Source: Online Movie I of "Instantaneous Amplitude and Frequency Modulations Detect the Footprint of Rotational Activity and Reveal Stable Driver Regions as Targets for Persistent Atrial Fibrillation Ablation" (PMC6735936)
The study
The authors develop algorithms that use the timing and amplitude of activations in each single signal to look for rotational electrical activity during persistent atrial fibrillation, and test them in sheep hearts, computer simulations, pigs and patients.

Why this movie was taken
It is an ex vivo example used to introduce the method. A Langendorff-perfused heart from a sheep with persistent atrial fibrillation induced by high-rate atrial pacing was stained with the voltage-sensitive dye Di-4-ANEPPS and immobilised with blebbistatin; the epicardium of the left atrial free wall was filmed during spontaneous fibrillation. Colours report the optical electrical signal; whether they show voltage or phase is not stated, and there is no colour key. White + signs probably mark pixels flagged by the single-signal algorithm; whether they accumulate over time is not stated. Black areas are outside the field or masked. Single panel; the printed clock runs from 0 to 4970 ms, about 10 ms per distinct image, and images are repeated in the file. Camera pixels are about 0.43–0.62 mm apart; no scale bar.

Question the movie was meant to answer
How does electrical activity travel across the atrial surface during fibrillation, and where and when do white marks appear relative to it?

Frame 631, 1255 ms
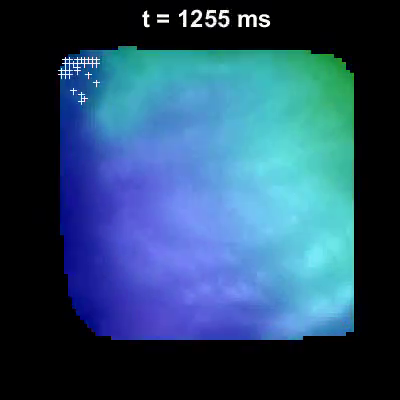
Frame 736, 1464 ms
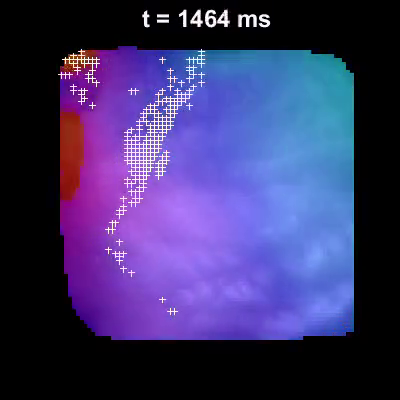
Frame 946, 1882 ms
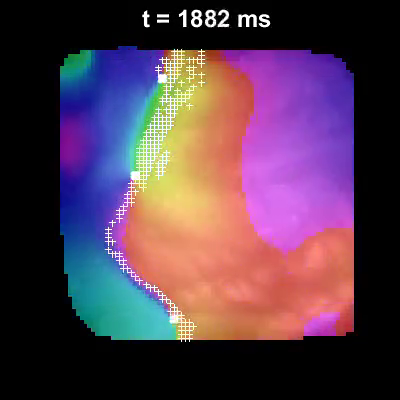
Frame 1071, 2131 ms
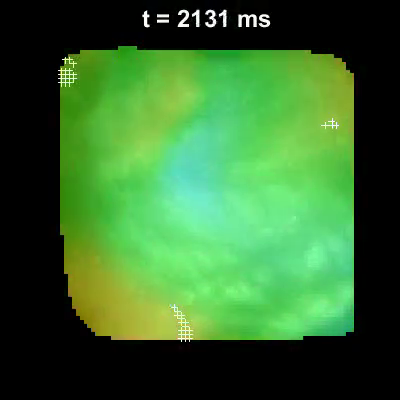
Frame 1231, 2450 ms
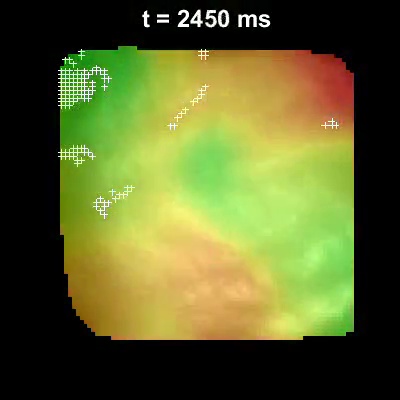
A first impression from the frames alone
Order and disorder alternate about once per second, as a beat between two regional rates would predict. Frames and notes: the fast side realigns with the centre near 1036, 1980, about 3078-3207 and 4293 ms, roughly every 0.95-1.2 s. Block lines and singularities cluster before each realignment, and broad waves follow the first three. Arithmetic from rates read in the movie: 150 ms beside 178 ms slips one whole cycle about every 950 ms. Inference: waxing and waning of fibrillatory complexity here may largely be a slow beat between two sustained rhythms rather than random wavebreak. Caveats: only three intervals, I chose the events, and the whole beat gained near 3078-3207 ms was not counted. The 4841 ms slip is on a different border and does not fit the spacing.

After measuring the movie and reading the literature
Two atrial rates beat at their shared border
In one fibrillating sheep atrium a faster patch gains roughly one beat per second on its slower neighbour, and signals near their border swell when the two are in step, but this lasts only a few cycles, does not pace the disorder of the whole field, and was not seen as a once-per-second rhythm in four other recordings.

The question was whether this atrium alternates between order and disorder because fast and slow regions beat about once per second. As a claim about the whole field, it fails. Disorder stays high through the strip's fourth realignment at 4312 ms, the number of bursts depends on smoothing, and 0 of 4 other movies alternate in this way. Pacing one side, longer records and raw voltage are the decisive tests and cannot be run.

The rate difference underneath is real. The colours are phase, so cycles can be counted: about 35 in the corner, 32 in the strip, 31 at the left margin, 28 throughout the wall. This is graded. After 1.3 s the strip gains 1.05 cycles per second on the centre, in three whole-cycle intervals of 1035, 966 and 916 ms. Before that it gains nothing, and its excess drifts. Only 444 of 1244 fast cells slip at 0.9-1.2 cycles per second, and other pairs have irregular intervals.

Singularities near slips prove little. In this movie 2277 of 2360 slips had one nearby, but a continuous phase map requires that, and two artificial regular clocks with a blended border reproduce it without tissue. Optical filtering and block lines can add false ones.

Amplitude gives an independent, though small, check. Online Figure I prints the voltage of one border pixel from this movie. Its spectrum has two peaks, 6.5 Hz and, by eye, about 5.5 Hz. All 4 of its envelope peaks fall when the upper-left site and the centre are in phase, but only 2 of 4 troughs fall in antiphase. The combined score beats every circular shift, and no wall cell matches as well. This is one author-chosen pixel, read by eye after the phases were known, and several sites were tried. In a two-tone toy with the faster tone larger, frequency rises as amplitude falls, which is the signature the detector reads as a drifting rotor. Beating and rotor drift are therefore not separated here, and may both occur.

The paper plots this modulation, and the two-peak spectrum without comment, and explains it by rotors. I found no slip or beat analysis in the parts I read. Frequency domains arising from failure of 1:1 conduction are established.

What is seen: graded rates, a short near-1-Hz slip, and a partial amplitude match at one pixel. Untested: cause, block and generality. Slipping domains are likely (85%), beating at that border is possible to probable (55%), and one beat governing complexity is unlikely (10%).

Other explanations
1. Drifting rotors (the authors): amplitude falls and local rate rises as a core approaches. For: singularities do drift through; flags precede them. Against as sole account: it does not by itself supply a sustained 3-7 cycle excess or the two-peak spectrum. But it is compatible, and a two-tone sum imitates its signature: with the faster tone larger, frequency rises from 6.09 Hz at maximum to 8.83 Hz at minimum amplitude; with the slower larger it falls to 3.17 Hz. The paper prints 8.5 Hz at the first trough. Not separated here; about 50% as a contributor.

2. Chance spacing of 3-5 bursts. For: burst number depends on smoothing; autocorrelation 0.23. Singularity-phase correlations (strip 0.44, top middle 0.87, no shift matching) cannot refute it because geometry forces them. The amplitude match argues against, on one pixel. About 35% for the apparent regularity.

3. Optical mixing: spatiotemporal filtering blends two tissues, giving nodes, a two-peak spectrum and singularities without any cell beating. Reproduced by the toys; false singularities at block lines are published. It needs the two rates, so explains the readout, not the rate difference. About 50% as a contributor.

4. Event selection. 1036 ms is a corner event and 3078-3207 ms a mixed-border one, so the listed series is not one pair's. Supported.

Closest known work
Nearest: PMC6735936 (source, opened). Same recording; plots the modulation and, unremarked, the two-peak spectrum; explains it by rotors. New here: per-region cycle counts, the phase-difference trace, and the timing of the printed envelope against it.

PMC3465829 (frequency-mapping review, opened in passages): rapid sources, loss of 1:1 conduction and well-demarcated frequency domains, citing Berenfeld 2002 and Mansour 2001. Same mechanism class; no slip timing in passages read.

PMC13705599 (phase defects, opened in passages): functional block yields false phase singularities. Same caution; no two-rate beat in passages read.

PMC6251188 (canine cholinergic atrial fibrillation, opened in passages): stable dominant frequencies and preferred singularity sites; no slip analysis in passages read.

Unopened leads: PMC8007783, PMC6492055. Kalifa 2006 (fractionation at high-frequency boundaries) is recalled only; a check did not find it.

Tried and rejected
- One beat period for all fast sites: rejected (268-1962 ms; spectral separations mostly near 0.5 Hz).
- Clear staircase: rejected for the strip; a ramp with weak slowing in phase.
- Singularities as proof that beating breaks waves: rejected (a check toy; topology). In the toy, singularities fill most of each cycle.
- Flag counts as disorder: not independent; flags need preceding cycles and anticipate singularities.
- Periodic disorder elsewhere: VI has one autocorrelation peak (0.73 s, 0.47), but its disorder simply stops at 3.5 s; VII 0.09 at 1.1 s; none positive in V and VIII.
- Rate spread against singularities: main r 0.69; partly the same geometry, ten bins. V: singularity present at low spread, none in the highest-spread bin.
- Slips without a nearby singularity: 3.5% main, 20% in V, 7-9% in VI-VIII; attributed to discretisation and edges, not tested.
- Envelope match at other sites: strip 0.84 (7% of shifts equal or better), left margin 0.32 (20%), top middle 0.72 (4%), lower left 0.59 (2%); corner 1.22 and inner corner 1.04 beat all shifts. Six fast sites were tried, uncorrected. The second inner-corner/centre trough set fails at 3.02 s (cosine +1.00).
- Movie II opened, not analysed (fragment of this movie). Movie IX and the pig movies not opened.

